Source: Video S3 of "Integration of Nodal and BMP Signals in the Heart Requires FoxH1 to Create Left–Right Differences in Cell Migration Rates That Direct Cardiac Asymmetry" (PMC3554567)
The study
The authors film myocardial cells in living zebrafish embryos and track them to measure direction and speed of migration, comparing wild type with embryos in which Nodal or Bmp signalling is altered.

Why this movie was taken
It is the spaw knockdown condition. The embryo was injected with a morpholino against southpaw (spaw), a zebrafish Nodal ligand, and carries a myl7:eGFP transgene (printed "myl17" in the caption), so myocardial cells are green. The green structure is the cardiac cone. Dorsal view; labels in the first frame put anterior at the top, posterior at the bottom, and the embryo's left and right on the left and right of the image. Confocal imaging of a tricaine-immobilised embryo in agarose at 29°C, starting at 19–20 hours post-fertilization; recordings in the study averaged about 4.5 h. The movie has 49 frames; the frame interval and scale are not given, and there is no printed clock.

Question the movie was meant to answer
When spaw is knocked down, how do myocardial cells on each side of the cone move, in direction and speed, and what happens to the shape and position of the cone?

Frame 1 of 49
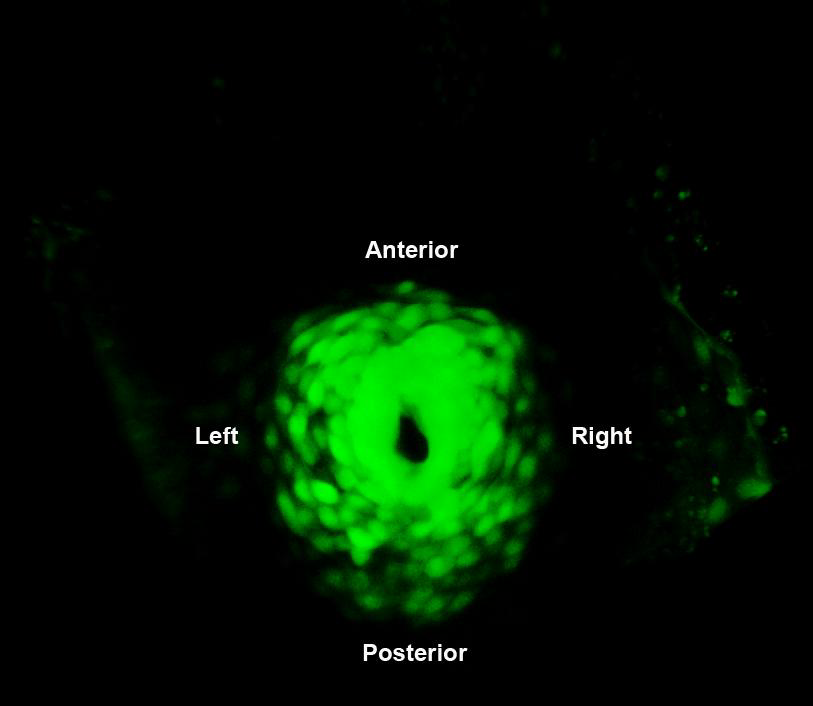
The myocardium has already assembled into the cardiac cone, a shallow disc of cardiomyocytes derived from the left and right heart fields, which meet and fuse at the midline. Every cell with an active myl7 promoter makes eGFP, so the signal marks differentiating heart muscle; endocardial cells are unlabelled. From other work, the inner, raised ring is mostly future ventricle and the looser rim mostly future atrium, and the central hole becomes the lumen.

Normally, Spaw made in the left lateral plate mesoderm signals to left-sided cardiac progenitors. Wild-type cells then migrate toward the anterior left, with left cells faster than right ones, so the cone rotates clockwise in dorsal view and its base shifts as it telescopes into a tube ("jogging"). Knocking down spaw should remove this left-sided cue, testing whether cells still migrate, and whether speed and direction still differ between sides.

At the start, fusion is complete: myocardium encircles a small, slightly oblique lumen. The inner cells are tightly packed, though their brightness probably also reflects overlapping layers, while individual rounded or elongated cells are resolved in the rim. The cone is roughly symmetric left to right, with a looser, dimmer posterior margin, and shows no clear sideways extension yet. One frame cannot reveal migration.

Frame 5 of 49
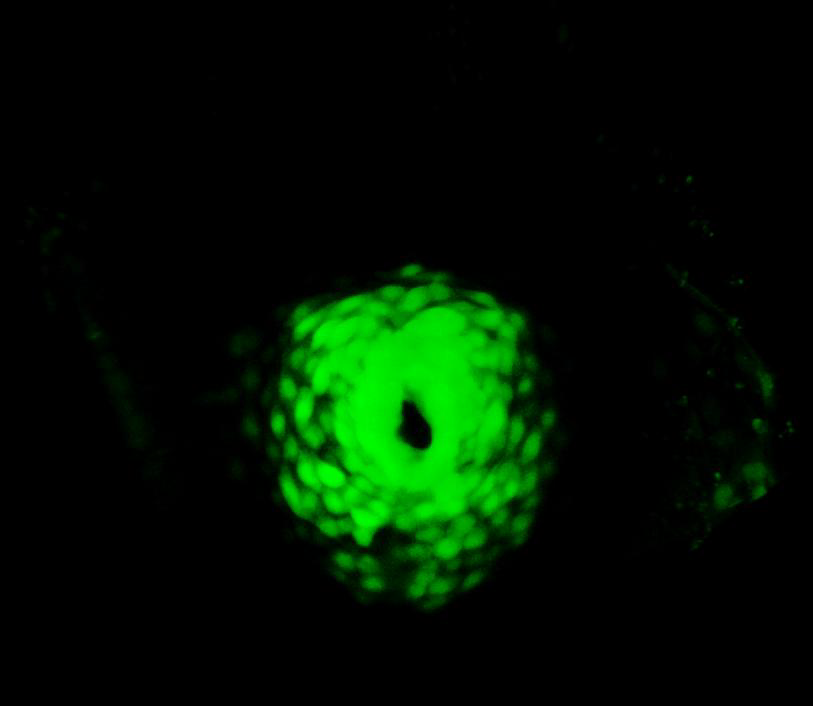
The myocardium moves anteriorly as an almost rigid sheet, with its cells keeping their neighbours. The anteriormost cell, the bright left-posterior cell and the small cluster jutting from the left-posterior inner rim all keep their places around the lumen, which keeps its oblique tilt. Right-rim cells advance about a quarter farther than left-rim cells, and both shift slightly rightward. This is the reverse of the normal pattern, in which Spaw makes left cells the faster ones, but the difference is small.

Faint structures outside the heart, on both sides, also move anteriorly by roughly half as much as the cone. Drift or growth of the embryo may therefore account for part of this advance, so it is not yet a measure of migration speed. Drift shared by both sides would not make the right rim outrun the left.

Rim cells on both flanks are sharper, and several dim cells lying outside the left margin are clearer. These could be late-differentiating cells accumulating eGFP, but a small focal shift would explain both changes.

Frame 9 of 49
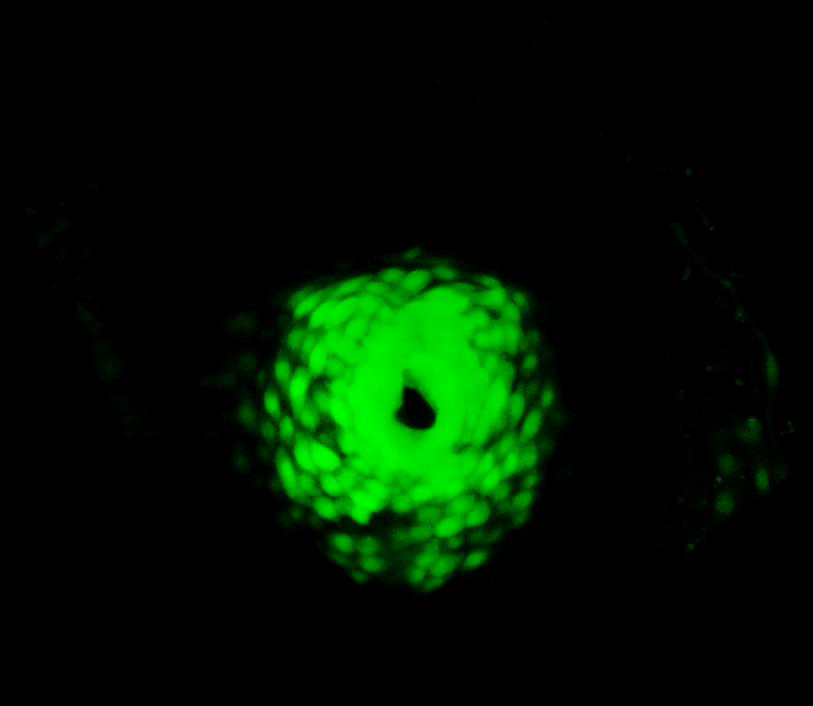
The cone keeps moving anteriorly as one sheet, with no detectable rotation. Right-rim cells again advance farther than left-rim cells, by about a fifth, while posterior and anterior cells advance about as far as the left rim. The anteriormost cell, the bright left-posterior cell and the jutting cluster keep their bearings around the lumen. If the left side were driving ahead, those landmarks would turn clockwise, so the lack of turning fits loss of the Spaw cue.

Faint structures on both sides of the heart now shift less than half as far as the cone, so most of the advance is probably movement of the heart tissue over its surroundings. Left-rim cells also edge outward, so the cone starts to widen slightly.

The lumen rounds up without growing: its posterior wall advances more than its anterior wall while its posterior part widens, turning an oblique slit into a rounder triangle of nearly the same area. Inner myocardial cells are probably rearranging around it, perhaps as the cone begins to deepen, though a focal shift could contribute.

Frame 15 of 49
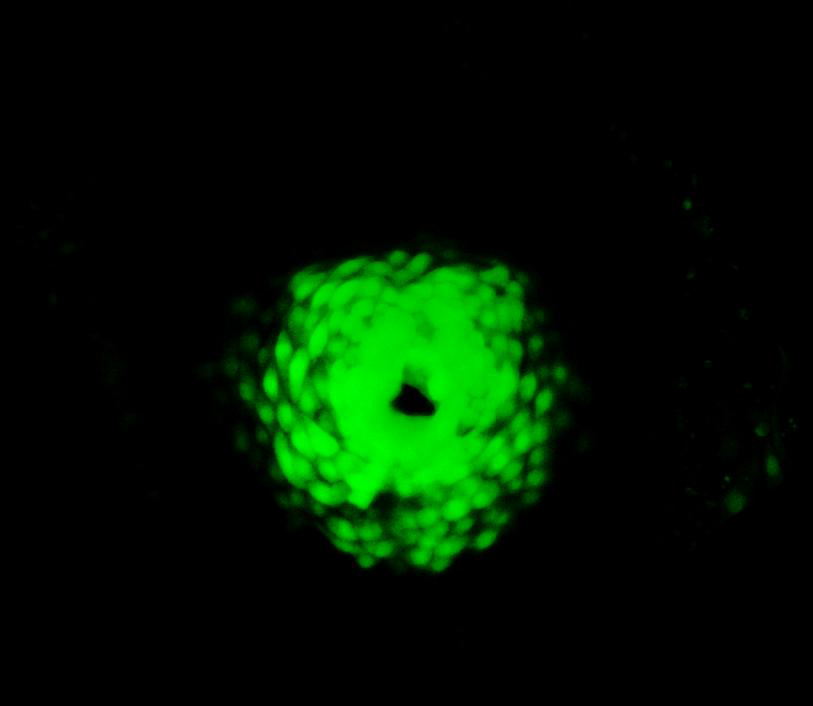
Myocardial cells on both flanks of the cone advance anteriorly, and the right side still moves more. Right-rim cells go nearly a fifth farther anteriorly than left-rim cells and also shift outward by about half as much again, so their total path is longer by over a quarter. Faint structures beyond them shift outward too, so that sideways part may not be active migration, but those structures hardly follow the anterior movement. Loss of the Spaw cue thus permits migration without a left-sided advantage.

The posterior cells keep a nearly constant distance from the jutting cluster. The weakly labelled gap between them becomes less obvious mainly because posterior cells brighten, through eGFP accumulation or focus, rather than because the margin closes up.

The lumen flattens into a low triangle: its posterior wall keeps advancing, while dim myocardial signal covers its anterior part, so the anterior edge hardly moves. Flank cells consequently advance about twice as far as the lumen's centre. The anterior wall may be tilting or folding over the opening. Signal outside the heart falls further over the same frames, so a change of focal depth could contribute.

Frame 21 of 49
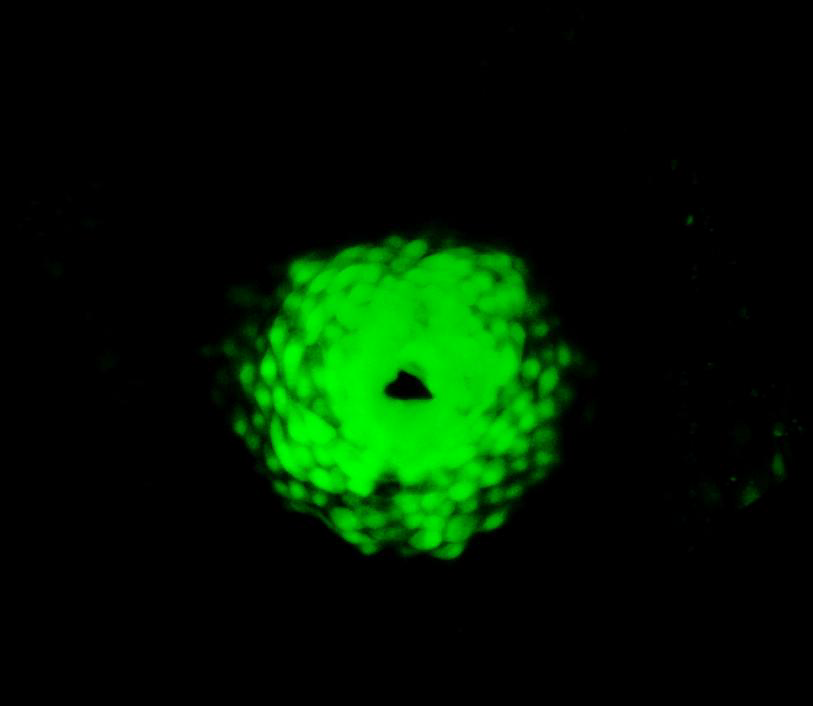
The right flank of the myocardium now clearly outpaces the left, advancing over a third farther. The cone turns counterclockwise by one to two degrees as a result. That is small, but it is opposite to the clockwise turn that left-sided Nodal signalling normally drives, and the left side has not led in any interval so far. This fits loss of the Spaw cue. The excess on the right may be variation in this one embryo rather than an active right-sided drive.

Whole-embryo drift explains little of this advance: the weak structures far to the right shift mainly outward, with almost no anterior movement, although they probably lie at another depth.

Both flanks spread slightly outward, continuing the widening of the cone, while the lumen stays a low triangle and shifts a little left within the cone, too little to count as jogging. A rounded myocardial bulge at the lumen's right wall appears and then merges with it, perhaps inner cells repacking.

Posterior cells further fill the weakly labelled gap, which is now almost enclosed behind the inner ring, and some left-posterior rim cells brighten, through eGFP accumulation or focus.

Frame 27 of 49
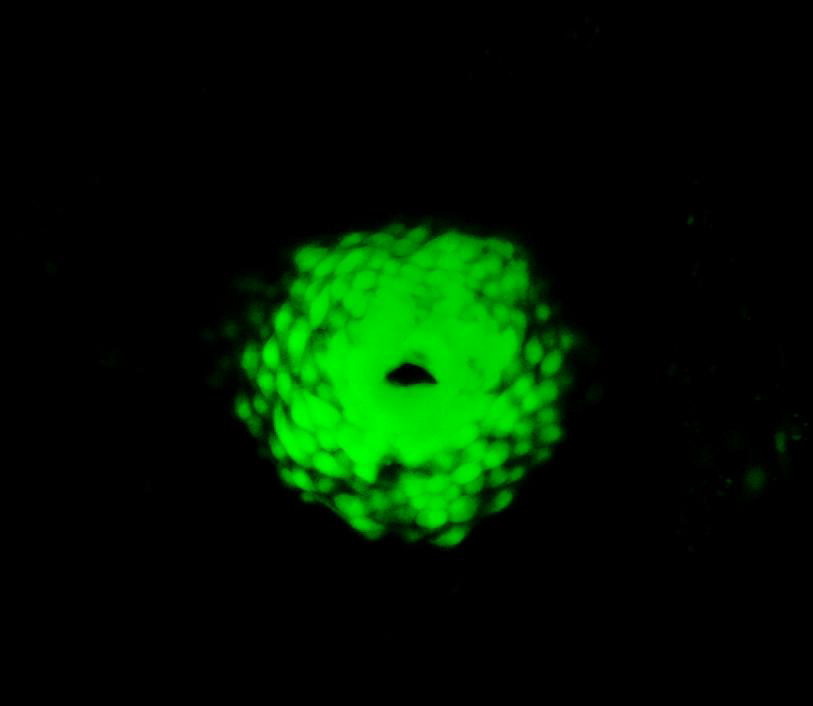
The myocardial cone keeps advancing anteriorly without clockwise rotation. The right flank still travels slightly farther than the left, by about a sixth, so the side-to-side difference shrinks. The whole sheet drifts slightly rightward, opposite to the normal anterior-left course. The jutting cluster and the flank cells hold their bearings, consistent with losing the Spaw-driven left-side speed advantage.

Most faint structures far to the right do not move along the axis, although a few shift anteriorly about as much as the heart. Uniform drift of the embryo therefore cannot account for most of the advance, which is probably migration of the myocardium itself.

Flank cells again slightly outpace the lumen on both sides. The lumen's posterior wall advances more than its anterior wall, flattening the opening toward a crescent; inner cells may be repacking or the cone tilting. The widening of the cone stops here, with the two flanks keeping their distance from each other. Anterior and left cells become easier to resolve as the signal dims, possibly through less overlap, though focus or bleaching could do the same. No sideways tube extension is visible.

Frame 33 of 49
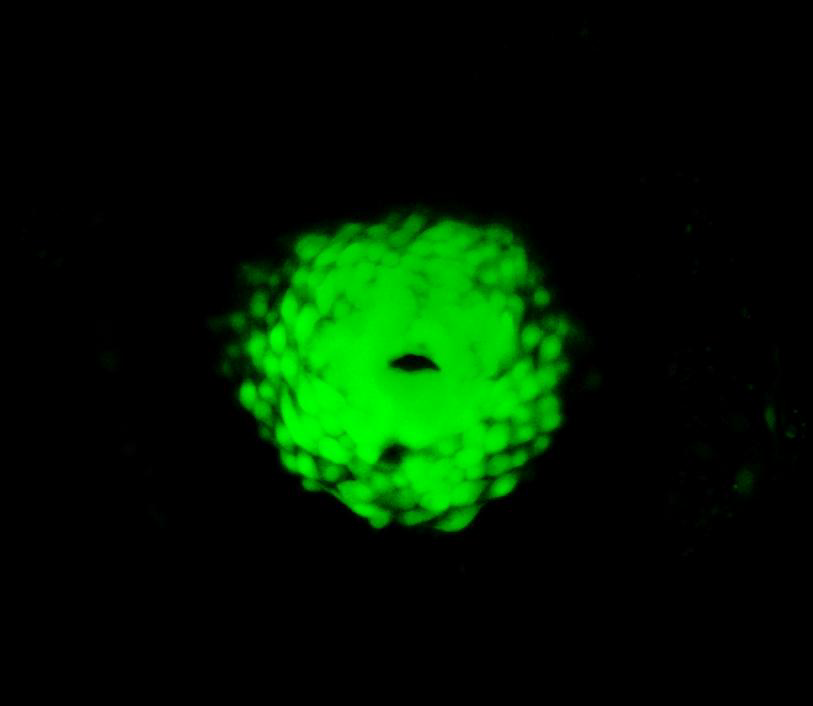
The left rim of the myocardium begins to converge on the midline while the cone still moves anteriorly. Left-rim cells now shift inward by nearly half as much as they advance, right-rim cells move very slightly inward, and the cone narrows for the first time. Anterior progress is nearly equal on the two flanks, so the earlier small lead of the right side has gone without the left taking over, and there is no clockwise turn. In another study, spaw morphant heart cells still converged, but without the normal faster convergence of the left periphery (PMC9492702).

The faint structures far to the right move in different directions and barely advance overall, so uniform embryo drift does not explain the heart's movement.

The lumen narrows further to a shallow crescent because its posterior wall again advances more than its anterior wall. Inner cells may be folding over it or the cone may be tilting. Posterior cells close around the weakly labelled gap, leaving a small pocket.

Cells outside the left-anterior rim that were very faint become distinct, probably late-differentiating cardiomyocytes accumulating eGFP, or cells coming into focus. No tube extends to either side.

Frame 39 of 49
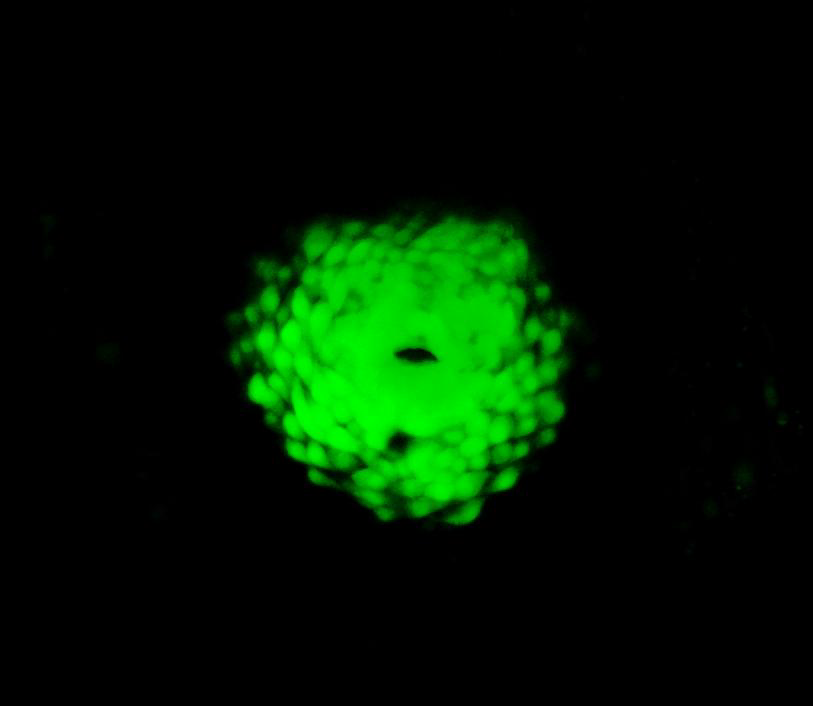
The anterior advance of the myocardium drops to about half, and convergence from the left becomes the main movement. The bright left-posterior cell and its left-rim neighbours move toward the midline by more than they advance, while the right flank moves anteriorly with little sideways shift, so the cone narrows further. Anterior progress is similar on both sides, but left cells cover more total distance. This is not the normal Spaw-dependent pattern: the left cells head anterior-right, and posterior cells shift rightward more than anterior cells, which is slightly counterclockwise if anything.

The few faint structures beside the heart do not follow this inward movement, so it belongs to the myocardium; one on the left does shift anteriorly about as far as the flanks, so part of the remaining anterior advance could be drift. The left rim is probably being drawn toward the inner ring as the cone gathers into a tube, though tilting of the cone could give the same view.

The lumen shortens slightly from its left end. The posterior pocket keeps its size and moves anteriorly and rightward with the tissue, so its closure has stalled. No sideways tube emerges.

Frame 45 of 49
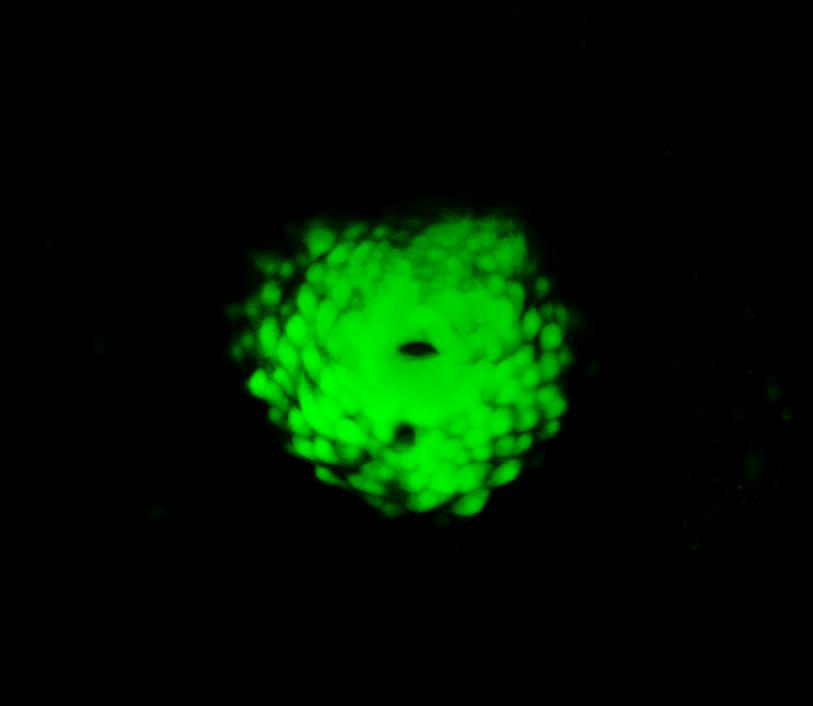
The posterior myocardium closes up slightly on the anterior part of the cone, as the anterior advance slows further. Posterior cells advance most, the right flank almost as far, the left flank about two thirds as far, and the anterior cells hardly move, so the cone shortens along its anterior–posterior axis. The posterior pocket is carried forward with the margin without closing. This probably reflects rim cells gathering toward the inner ring, although tilting of the cone would look similar.

Convergence from the left continues but more weakly: the bright left-posterior cell and its posterior neighbours still move toward the midline, while the outermost left cells have almost stopped doing so. Right-posterior cells gain a little on left-posterior ones, and the posterior margin shifts rightward. The cone is skewed by less than a degree, counterclockwise, opposite to the turn expected with left-sided Nodal signalling.

The lumen moves anteriorly but keeps its size and shape, so its narrowing has paused. The anterior wall dims and a faint midline notch becomes clearer, through folding or a change of focal depth. Still no tube extends sideways.

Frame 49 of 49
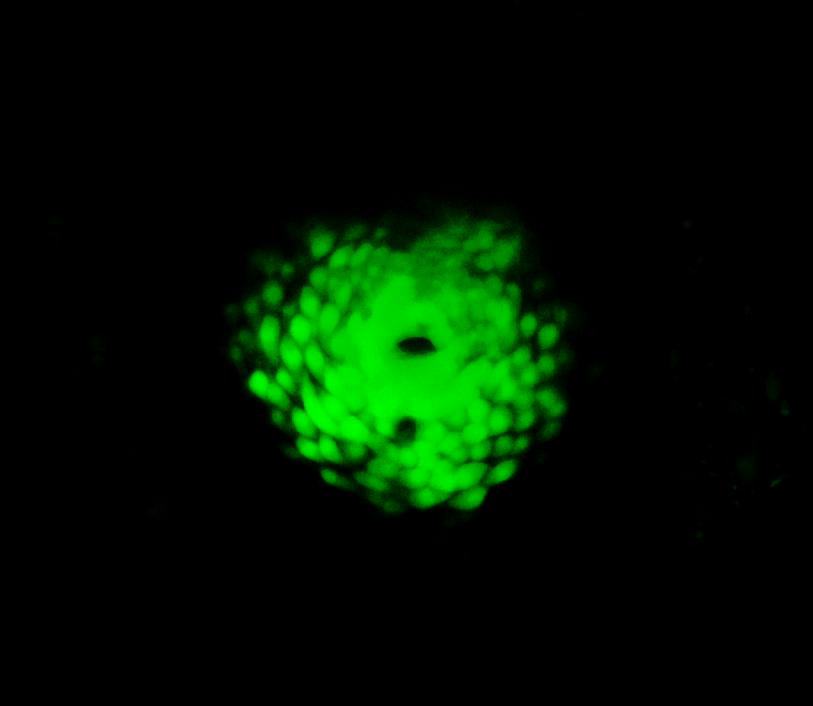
The myocardial cone now draws in slightly from all sides instead of moving anteriorly as a sheet. Posterior cells and the posterior pocket still advance, while flank cells make almost no anterior progress and the anterior cells slip marginally back. Right-rim cells and inner left-flank cells, including the bright left-posterior cell, shift a little toward the midline; the outermost left cells stay put. Rim cells are probably gathering toward the inner ring as the cone deepens, though tilting could look similar.

The lumen moves slightly anteriorly and opens a little along the anterior–posterior axis, so its narrowing has not resumed. The anterior wall dims further, especially on the right, through focal change, bleaching or folding.

By the end, the cone is roughly symmetric around a near-midline lumen. Over the whole recording right-rim cells have advanced about a quarter farther than left-rim cells, and the cone has turned about 5° counterclockwise. In the paper's wild-type movie, left cells lead, the cone turns about 26° clockwise and is displaced left. The contrast fits loss of the Spaw cue: cells still migrate, but without left-sided speed advantage or anterior-left direction. Later jogging cannot be excluded.

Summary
Cardiomyocytes from the left and right heart fields have fused into a cone around a central lumen; the myl7 reporter shows the muscle but not the endocardium. In wild type, left-sided Spaw biases migration so the cone rotates clockwise and jogs left. Here, with spaw knocked down, the myocardium advances anteriorly as one coherent sheet, and the left side never leads the anterior advance. Right-rim cells instead move slightly farther, most clearly in frames 15–21, so over the movie they advance about a quarter farther than left-rim cells and the cone turns about 5° counterclockwise. The advance slows steadily, halves after frame 33 and has nearly stopped by frame 49. The cone widens by about a tenth until frame 21, then narrows by a similar amount from frame 27, mainly as left-rim cells move inward. Posterior cells advance farther than anterior ones, so the cone shortens slightly. The lumen changes from an anterior–posterior slit (frame 1) to a transverse crescent (frames 27–39), probably through inner cells repacking, folding or tilting. The cone ends near the midline without forming a sideways tube.

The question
Largely answered for this embryo. Cells on both sides move mainly anteriorly, with a slight rightward component; right-rim cells are a little faster until about frame 27, the sides are then nearly equal, and around frame 39 left cells cover more distance only because they converge on the midline. The cone stays roughly symmetric, shortens slightly, and shows neither clockwise rotation nor leftward displacement. In the paper's wild-type movie, measured the same way, left cells outpace right cells almost throughout, the cone turns about 26° clockwise and it moves well to the left. The contrast fits loss of Spaw-driven asymmetry; midline hearts and almost no disc rotation are also reported after loss of Spaw (PMC9492702, PMC12539208). The small right-sided lead need not be a spaw effect: the paper's bmp4/spaw double-morphant movie turns about 5° the other way, so differences of this size may be embryo variation. Faint structures beside the heart move about half as far as the cone at first and hardly at all from frame 15 to 33, so most of the advance is not drift. Absolute speed cannot be given without scale and frame interval, a control-morpholino movie is missing, and later jogging remains possible.

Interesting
1. A small unlabelled pocket becomes enclosed behind the inner ring by frame 33, then keeps its size and travels with the tissue to frame 49. It could hold unlabelled cells or mark incomplete posterior closure. I am confident it persists, unsure what it is. Test: add an endothelial reporter and a membrane label, and compare with wild type.

2. Cells outside the left rim are barely detectable at frame 1, brighten many-fold by about frame 33 and move in step with the cone, while signal elsewhere outside the heart fades. They are probably late-differentiating, possibly atrial, cardiomyocytes; addition of newly labelled cells at the cone periphery is known from other work (PMC9492702). Focal change or tilting remains a serious alternative, so confidence is moderate. Test: photoconvert existing myocardium and image full z-stacks to find newly labelled cells.

3. The lumen turns from an anterior–posterior slit to a transverse crescent because its posterior wall advances more than its anterior wall. The cone may tilt or fold without Nodal-driven rotation. The shape change is clear; its mechanism is not. Test: reconstruct the cone in three dimensions and track inner and rim cells separately in knockdown, spaw mutant and wild-type embryos.

